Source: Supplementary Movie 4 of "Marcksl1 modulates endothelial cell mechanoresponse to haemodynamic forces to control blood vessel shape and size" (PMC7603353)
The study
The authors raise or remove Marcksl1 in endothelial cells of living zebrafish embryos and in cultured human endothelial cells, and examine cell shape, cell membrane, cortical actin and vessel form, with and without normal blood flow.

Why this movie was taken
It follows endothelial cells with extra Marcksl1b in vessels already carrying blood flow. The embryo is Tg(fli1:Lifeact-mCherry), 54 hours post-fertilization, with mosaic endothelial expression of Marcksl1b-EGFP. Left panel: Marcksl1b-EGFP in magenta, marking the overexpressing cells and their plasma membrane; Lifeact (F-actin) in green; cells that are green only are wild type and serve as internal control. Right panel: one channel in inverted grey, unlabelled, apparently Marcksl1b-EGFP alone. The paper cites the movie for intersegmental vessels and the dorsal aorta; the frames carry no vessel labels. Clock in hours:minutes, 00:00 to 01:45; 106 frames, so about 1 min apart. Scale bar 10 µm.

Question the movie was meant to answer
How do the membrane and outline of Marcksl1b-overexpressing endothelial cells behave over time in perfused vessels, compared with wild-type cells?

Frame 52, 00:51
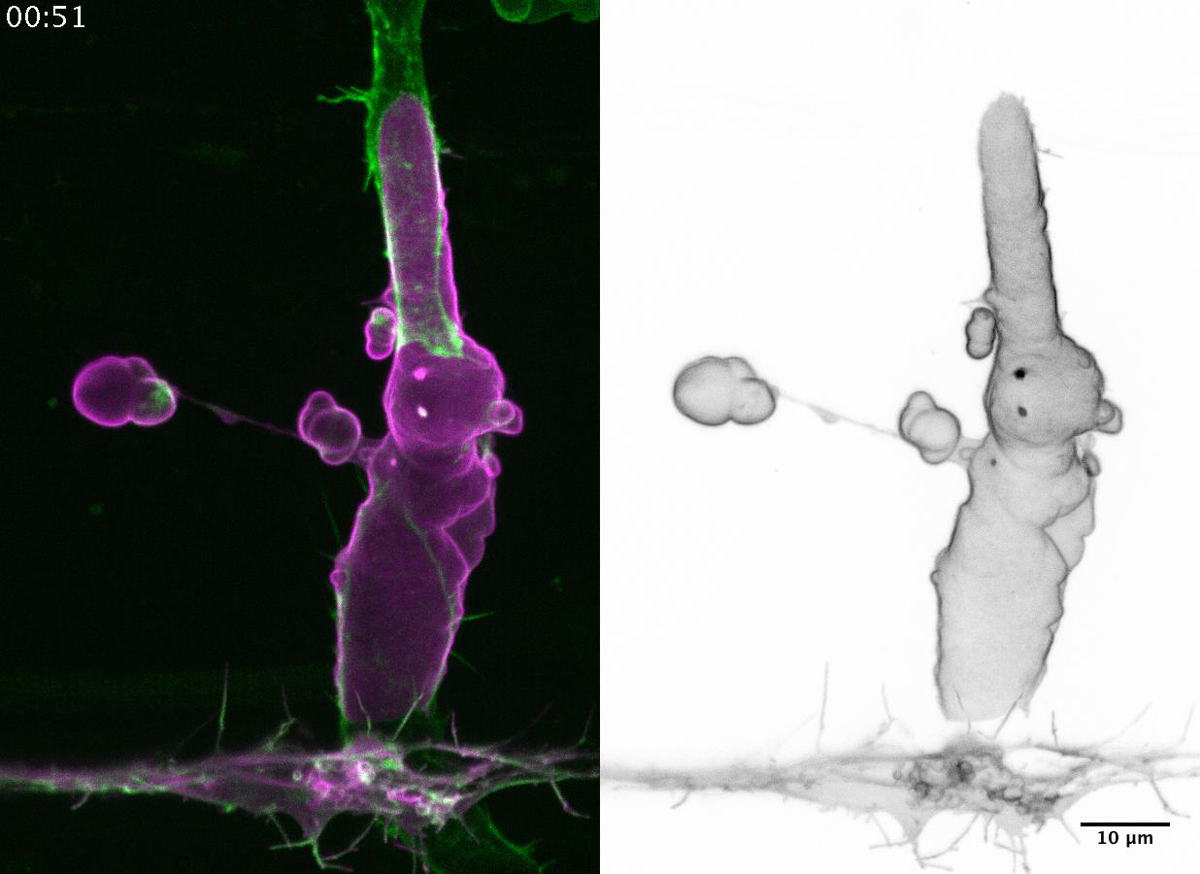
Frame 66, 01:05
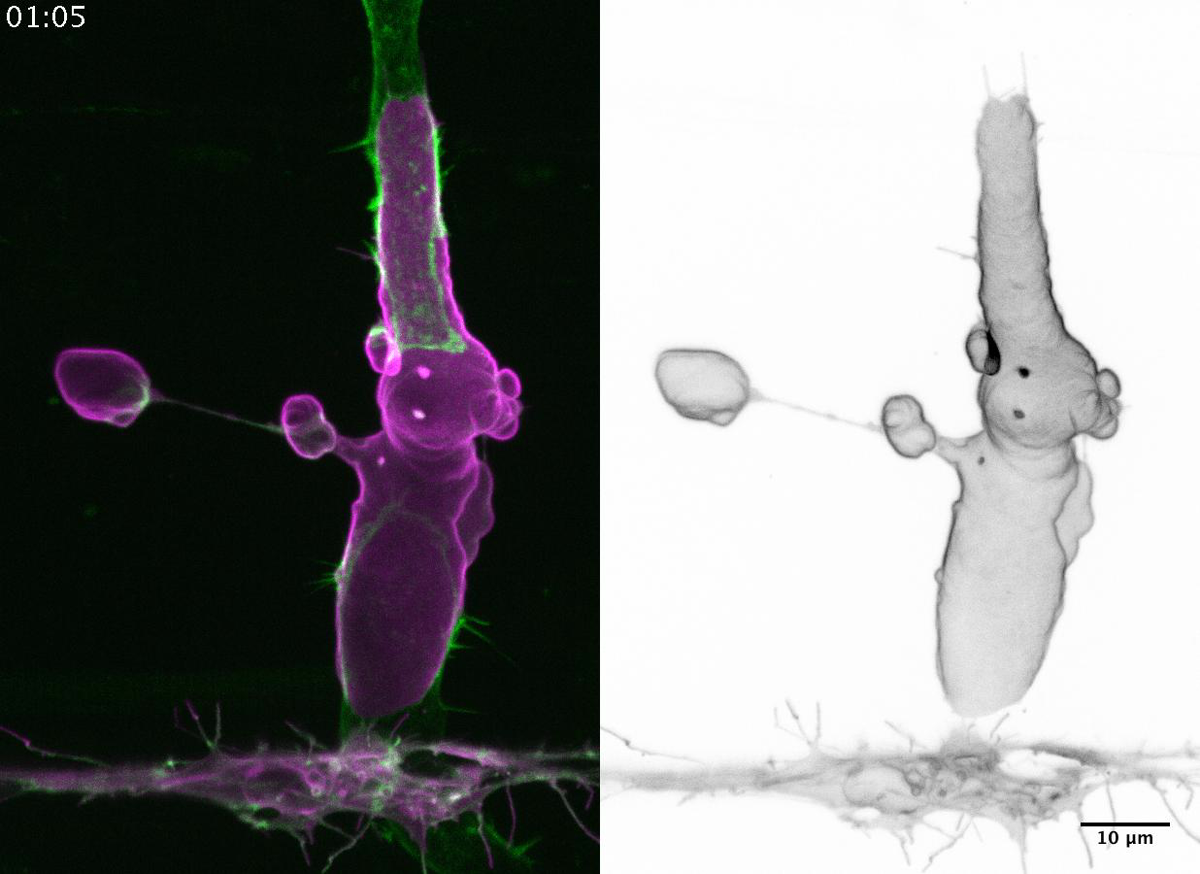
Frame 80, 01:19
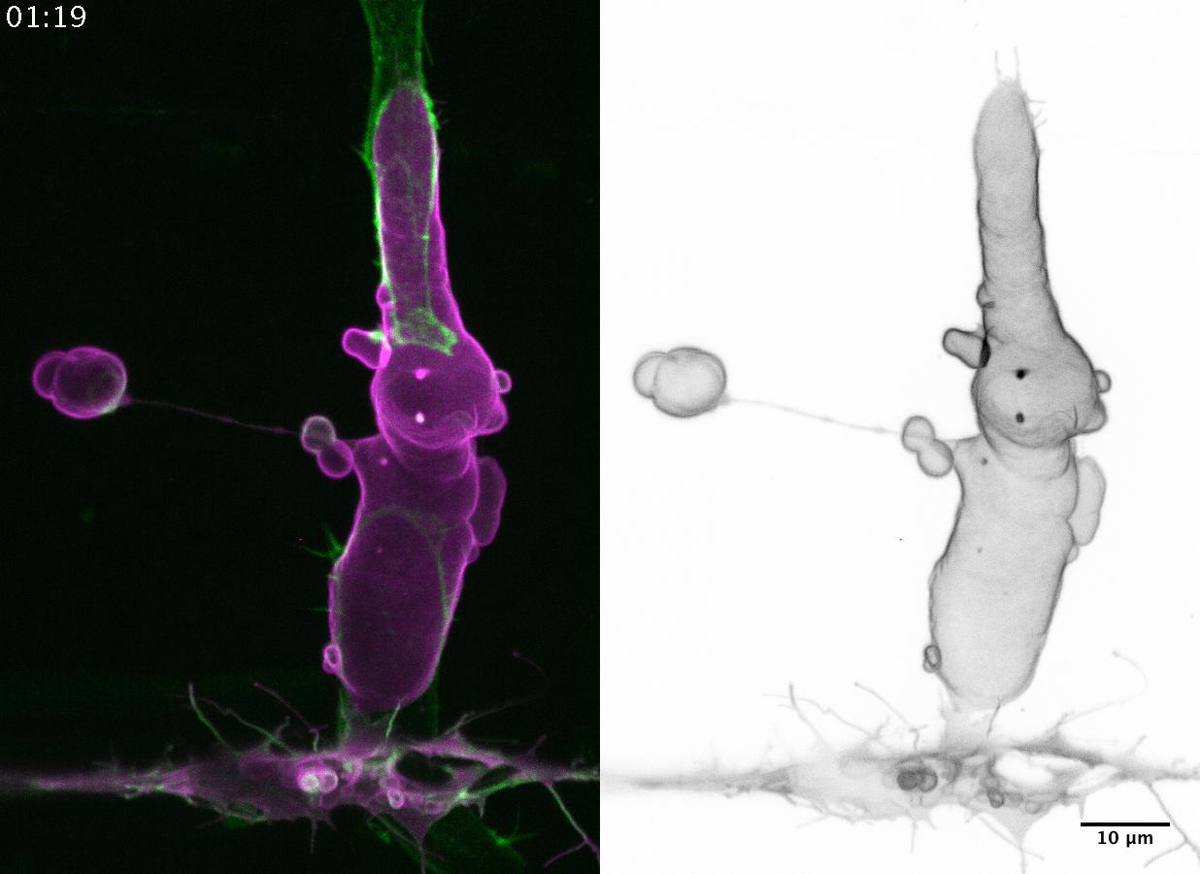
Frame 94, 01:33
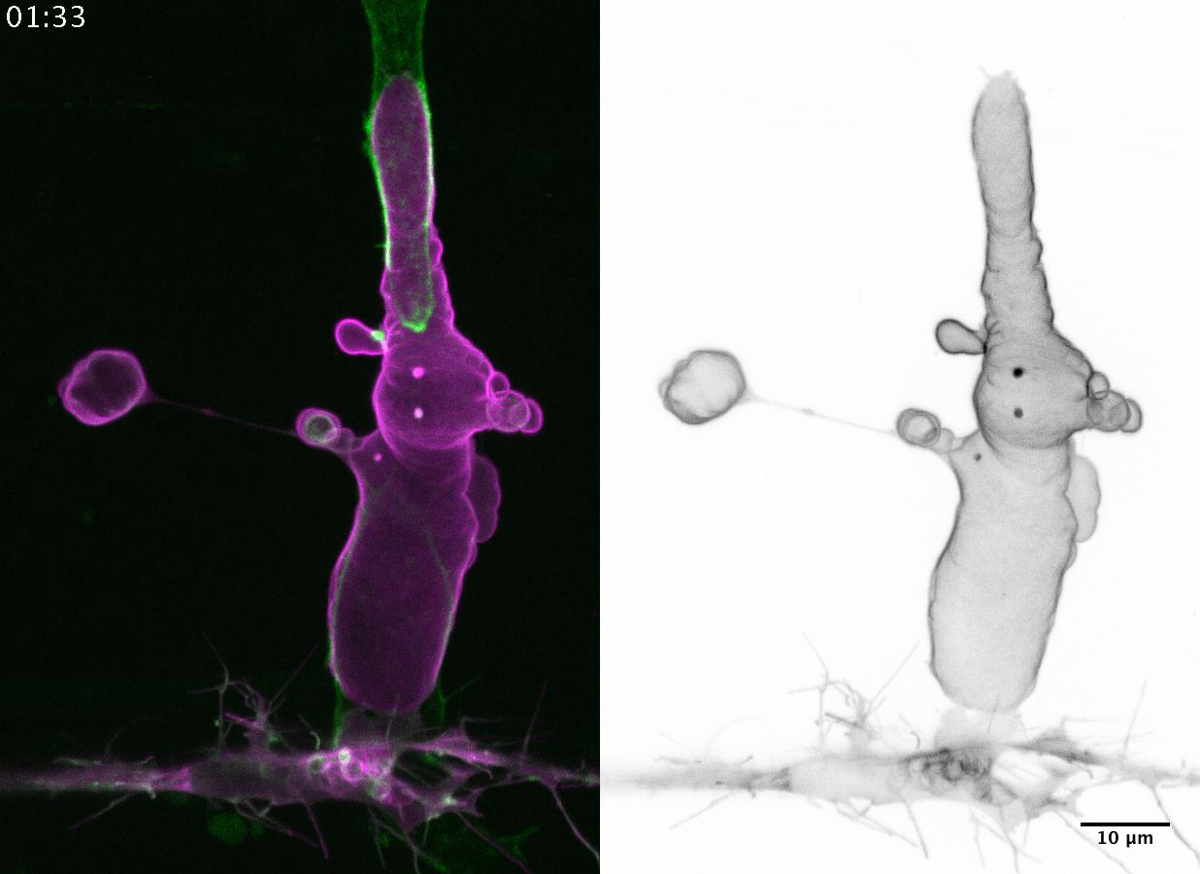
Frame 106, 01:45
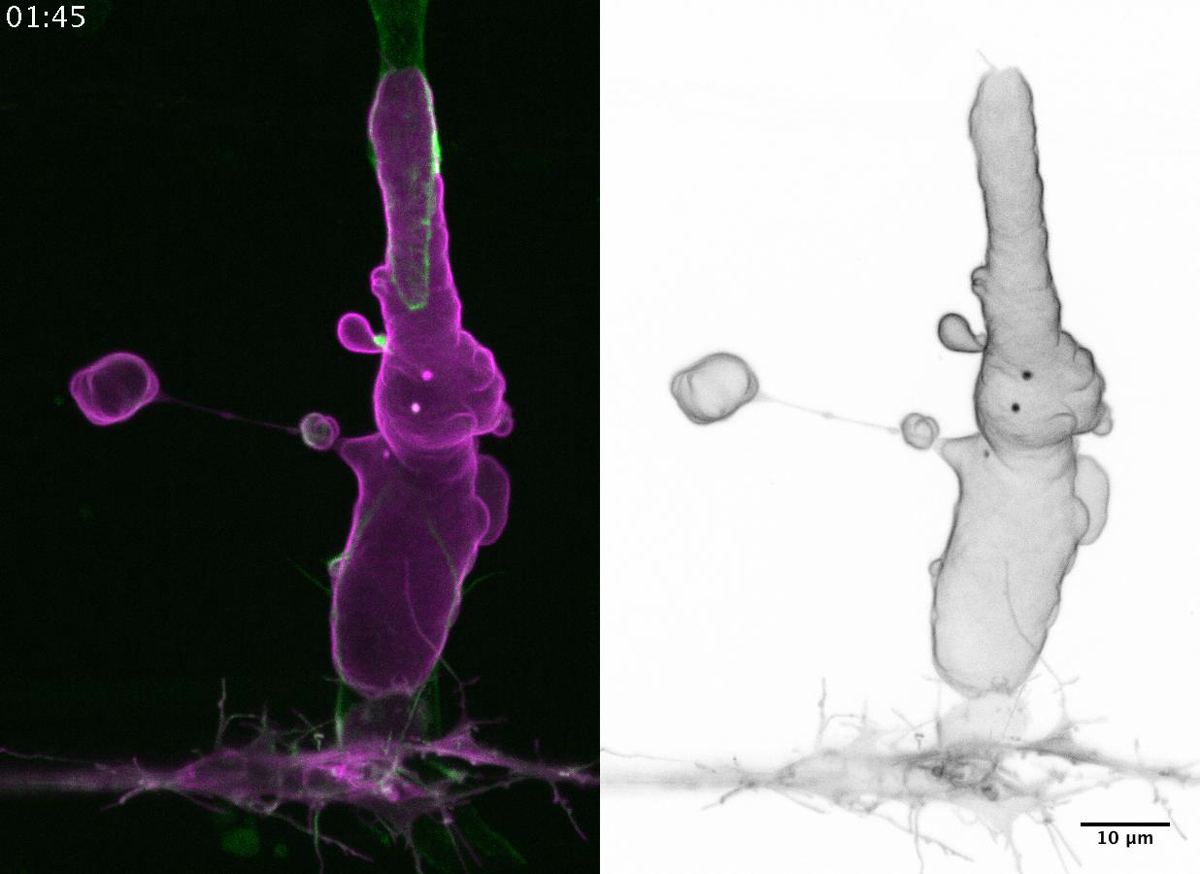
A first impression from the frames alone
The tethered balloon largely stops its fill-and-squeeze rounds and loses its actin polarity. Seen: up to about 01:24 the balloon changes lobes in nearly every sampled frame, and its Lifeact is usually concentrated on the tether side. From about 01:27 to 01:45 it stays one rounded body with shallow domes and only a faint, even Lifeact rim, although it is still tethered. This follows the stretching and thinning of the tether around 01:15-01:19. The notes describe continued remodelling and do not pick out this change of state. Inference: the balloon may have run short of actomyosin or ATP once tether exchange fell, or its cortex may have become uniform and stable. Lifeact fading could hide weak polarity, but the steadier outline comes from Marcksl1b-EGFP and needs another explanation.

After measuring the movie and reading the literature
A tethered blebbing balloon abruptly freezes, actin spreads
In one film, one balloon of endothelial cell on a long thin thread changes shape every minute for about 85 minutes, then within a few minutes nearly freezes while the actin gathered at its thread end spreads evenly around its edge, although the nearest blebs keep moving.

Tests that could decide the cause cannot be run on this film: exchange through the tether, myosin, pressure, calcium or ATP, and recovery after the last frame. The event was counted once, in one balloon; none of five other opened movies shows it, and only two of those allow a fair view of actin at comparable or better time resolution.

What is seen is strong. A balloon about 9 µm wide, on a tether roughly 25 µm long, forms and withdraws lobes every minute, with F-actin concentrated at its tether side. Between frames 85 and 88 this stops. Outline change falls from medians of 0.093-0.127 to 0.027, and none of 85 earlier intervals was as quiet as the noisiest late one. The membrane pattern becomes nearly constant (correlation 0.98). The tether-side to far-side Lifeact ratio falls from 3.9 at frame 85 to about 1.0 by frame 93, while the GFP ratio changes little. The far side doubles as the tether side falls, which bleaching cannot do; the even rim is visible directly. Integrated Lifeact does fall by about 16%, so this is mostly redistribution with some loss.

The change is largely local. Three of five comparison regions, including the bleb at the tether's base, keep their pace. Two calm modestly. The balloon itself had eased from about frame 60, and was slowly shrinking before the switch. The tether begins to shorten at about frame 84. These make the switch less sudden and less isolated than a simple reading suggests.

The likely account, inferred, is that an even cortex offers no weak site for new lobes. The source paper says secondary blebs begin where cortical actin is low, that full actin envelopment leads to retraction, and that incomplete coverage leads to persistence. Here an even rim is followed by about 18 minutes of near-stasis, without retraction. The rim may be too weak to contract, the tether may block withdrawal, or retraction may come later. A tethered bleb in Movie 10 became enveloped, kept budding and was retracted, but in a segment that probably had reduced flow, so it is not a clean comparison.

The trigger is open. The tether is dim by frames 75-76, about ten minutes before the switch, yet lobes stay vigorous to frame 85. Starvation is possible and not shown.

The paper shows this balloon as a still (Fig. 5d), and Fig. 6 covers small blebs; the switch is not described in what I read. The only paper I opened is the source; other leads were read as abstract openings. I rate it a real, single, unreported instance of bleb arrest with cortical actin redistribution.

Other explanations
All are untested as cause; likelihoods are judgements and overlap.
1. Loss of exchange through the tether (energy or actomyosin shortage). For: tether GFP and Lifeact are low by frames 75-76 (GFP about 25 to 11, Lifeact about 38 to 8 from frame 70), and balloon activity had eased somewhat since frame 60; tether-base bleb keeps cycling. Against: the easing began before that dimming, vigorous lobes continue to frame 85, and F-actin is retained. Tether readings are confounded by beads, curvature and bleaching. About 0.3.
2. Loss of driving pressure or lumen connection. For: new blebs contain plasma (Fig. 5f) and reduced flow reduces blebbing in the paper. Against: no lumen marker here; balloon cycled 85 min on a thin thread. About 0.2.
3. Dying fragment. For: abrupt, area loss. Against: no fragmentation, membrane signal retained. No death marker. About 0.2.
4. The paper's envelopment-then-retraction, cut short by the film's end, or mechanically blocked by the tether. For: actin envelopment, about 11% area loss from frame 86, balloon drawn toward vessel. Against: not retracted in about 18 min. About 0.3.
5. Imaging: no repeated frames; bleaching cannot raise the far side; a strong field-wide effect is not seen, but 2 of 5 regions calmed, so light stress hitting a small fragment hardest remains possible, about 0.15.

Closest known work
Nearest paper opened: PMC7603353 (source). Same: secondary blebbing at low-actin cortex, actin enveloping a bleb, persistent blebs. Left as new: one tethered balloon passing from long polarised cycling to an even actin rim and near-stasis, without retraction for about 18 min.
Not opened, opening of abstract only: PMC11906356 (blebbisomes, released blebbing bodies); PMC4328143 (stable-bleb switch, polarised balloon shape); PMC4632591 (model of bleb retraction by cortex re-formation); PMC10110397 (endothelial membrane cysts in zebrafish). Whether their full text reports a similar arrest is unknown.

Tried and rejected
A loose first mask with a halo was replaced. Repeated frames: none, smallest interframe difference 2.87. Bleaching as the cause of lost polarity: rejected by the far-side rise. Equal field-wide slowing: rejected, though 2 of 5 regions calmed. Tether intensity around frames 15-30 failed (near zero or negative; search line missed the tether). Withdrawn from my first draft: that balloon activity did not weaken before the switch (it had eased since frame 60), and that Movie 10 shows the usual course (its retraction falls in the second movie segment, after the clock restarts, probably the reduced-flow treatment).

